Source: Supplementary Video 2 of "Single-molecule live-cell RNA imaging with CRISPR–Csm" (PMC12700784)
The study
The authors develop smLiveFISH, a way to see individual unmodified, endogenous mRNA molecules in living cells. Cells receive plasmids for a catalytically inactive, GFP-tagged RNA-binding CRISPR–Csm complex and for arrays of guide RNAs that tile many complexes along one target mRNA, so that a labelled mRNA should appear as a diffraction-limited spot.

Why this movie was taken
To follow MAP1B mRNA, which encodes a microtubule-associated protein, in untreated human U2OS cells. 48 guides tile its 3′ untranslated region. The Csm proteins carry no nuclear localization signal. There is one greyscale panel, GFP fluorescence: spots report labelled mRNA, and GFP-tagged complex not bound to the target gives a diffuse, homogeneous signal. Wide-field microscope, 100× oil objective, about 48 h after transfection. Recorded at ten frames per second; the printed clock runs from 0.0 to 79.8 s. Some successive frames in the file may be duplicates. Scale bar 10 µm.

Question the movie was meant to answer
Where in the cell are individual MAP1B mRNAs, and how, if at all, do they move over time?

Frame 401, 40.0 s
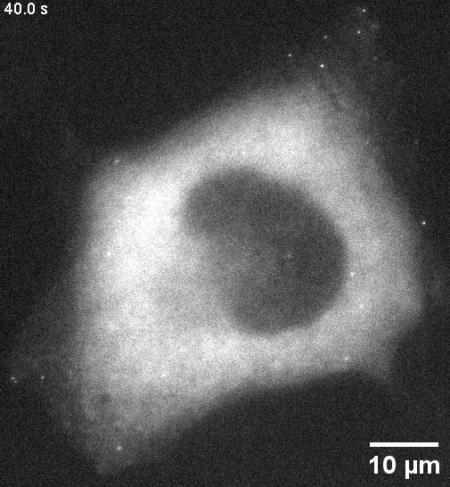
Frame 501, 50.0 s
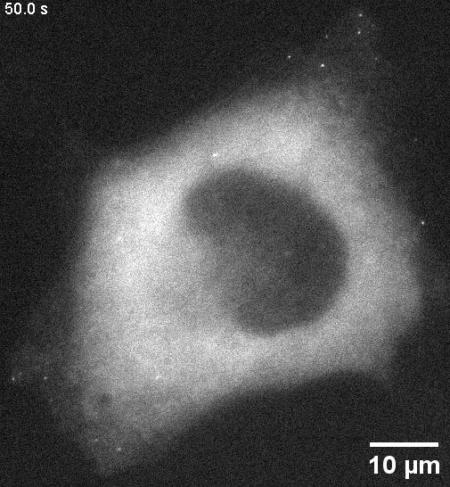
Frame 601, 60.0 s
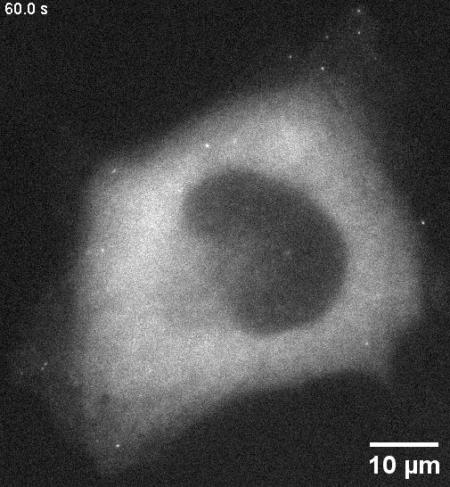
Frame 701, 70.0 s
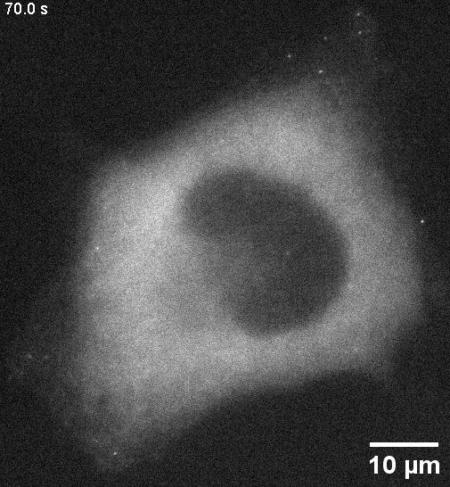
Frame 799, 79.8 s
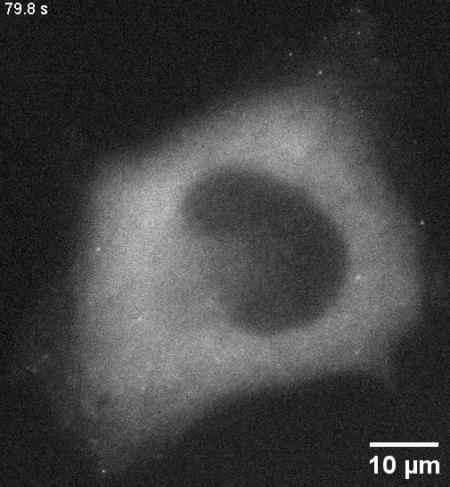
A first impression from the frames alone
Late, nearly straight inward travel of a perinuclear mRNA that the notes did not follow. Frames: in the close-ups at 75.2, 77.6 and 79.8 s a spot moves consistently inward toward the concavity, by my estimate about 3.5 µm in 4.6 s (0.7 to 0.9 µm/s). Spots nearer the edge at 63.8, 66.0 and 70.6 s could be the same mRNA earlier, but that link is not secure. Inference: if it is one molecule, this is the best candidate for inward motor transport in thick cytoplasm, where the notes found mainly wandering. Microtubule minus ends often lie in a nuclear concavity, which would suit dynein. Three sampled positions do not exclude diffusion.

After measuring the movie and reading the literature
Inward-moving mRNA: chance wandering not excluded
One labelled mRNA really does move about 3.6 µm inward in the last 4.6 s of the movie, but it wobbles sideways like a freely wandering molecule, and diffusion alone could produce such a stretch often enough that motor transport is not shown.

Near the end of this movie one labelled MAP1B mRNA, in thick cytoplasm left of the nucleus, moves inward. The first reader asked whether a motor carries it. The movement is seen; its cause is untested. Nothing marks microtubules, dynein or the centrosome, and I found no undoubted motor run in equally thick cytoplasm for comparison.

Tracked through every decoded frame, the spot travels 3.60 µm from frame 753 to 799, 0.78 µm/s. It can be followed back to frame 661, with a path score of 323 against at most 145 in 20 shuffled controls. It ends 11 µm from the nuclear mask, so it is neither perinuclear nor at the concavity. It wanders, steps back outward twice, runs inward at about 1 µm/s for 2.4 s, then nearly stalls.

Sideways jitter speaks against a tightly held run. The five cleanest lamellar runs in this cell jitter by 0.03-0.08 µm per 0.2 s. A simulated straight run in this background gives 0.04 µm. The candidate gives 0.24 µm, like simulated diffusion (0.18-0.27) and more than 25 of 25 simulated straight runs. But other runs here reach 0.13-0.27, and the clean controls that I located sit in dim regions. Looser attachment in thick cytoplasm could look like this.

Could chance make the distance? In a preselected window, 0-3% of diffusing tracks match. Scanning about 290 track-seconds in the bright body, and requiring both the fast straight run and the net distance, chance gives at least one such stretch with probability 0.40 at the candidate's own D of about 0.14 µm²/s, 0.09 at D 0.10, and 0.225 with D from 15 neighbouring tracks. Those count every direction; inward alone would be rarer. The MSD exponent also rises, from 0.90 to 1.45, and no other bright-body track covers this distance. Chance is thus permitted, not proved.

I lean to diffusion (about 55%), with loose or intermittent motor engagement close behind (about 36%). Similar jittery stretches in puromycin-treated NOTCH2, 9 in 1464 track-seconds, fit diffusion but concern another mRNA.

The paper, the nearest known work, already reports MAP1B mRNAs moving temporarily toward the nucleus. Its Fig. 3e covers only the first 30 s, and Extended Data Fig. 7 shows no tracks, so this event is not plotted. What remains new is one ambiguous track. A longer recording with a microtubule marker and a nocodazole arm would settle it.

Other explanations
1. Motor-assisted inward transport with loose, intermittent or bending-track attachment: about 36%. For: late superdiffusion; 1.04 µm/s lies within the paper's directed speeds (Fig. 4d); inward runs occur in the lamella of this cell; the chance probability is modest, not high; and accepted-looking runs in MOESM5 can jitter by 0.255 µm when nearer the body (trk15c), so jitter does not rule a motor out. Against: jitter 3-7 times the cleanest lamellar runs, back-steps, stall. A tightly held, straight run is disfavoured by the simulation (0 of 25), but there is no real thick-cytoplasm motor run to confirm this.

2. Cytoplasmic flow or hitchhiking: about 7%. Global drift is at most 0.25 px; another spot about 11 µm away does not share the motion. Local flow was not measured.

3. Identity switch or noise track: about 2%. Path score far above 20 of 20 shuffled controls; dim gaps leave a small chance.

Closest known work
Nearest: PMC12700784 (source, opened). Same movie and mRNA; reports inward reversals and pauses, shown in the lamella. Left as new: only this single track, later in time and in thick cytoplasm, with an unproven cause.

PMC7921559 (opened passages): endogenous ASPM mRNA moves toward centrosomes at 0.5-1 µm/s, hand-tracked in thick cells. Similar speed and inward direction; differs in mitotic cells and a known target.

PMC8594469 (opened passages): only 3-6% of reporter mRNA tracks are long and directed (net > 4 µm, linearity > 0.7) and nocodazole abolishes them; others look Brownian. This spot's last 4.6 s would fail both cuts, though those cuts were set for whole tracks.

PMC4764586 (opened passages): single β-actin mRNAs, apparent D 0.12-0.19 µm²/s, like the value inferred here.

PMC9804286 (opened passages): neurons; more than 1.5 µm in one direction counts as motor-driven. This spot would pass that looser rule.

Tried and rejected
- My first draft called the jitter comparison decisive and the motor reading unsupported. The location check showed that the clean comparison runs lie in dim regions, and the joint test gave only modest chance probabilities. I therefore lowered diffusion from 65% to 55% and changed the verdict to cannot tell.
- The looser single-criterion scan in a check (6-13% and 4-28% per 14 s) overstates chance, because the two criteria were not required together; a check replaces it.
- First injection test discarded: the tracker locked onto a real spot.
- Covariance noise estimates were negative, so D came from sideways steps; a check's Brownian p-values (0.005-0.44) depend on D and statistic.
- The greedy linker split the candidate and drew false cell-edge contours at lower right; no claim rests on them. Its track count and the measured D of other tracks are biased toward slow spots, which are easier to link.
- MOESM5 nucleus mask failed; the repair in a check is rough.
- Drift, frozen frames and identity switching were considered and found insufficient.

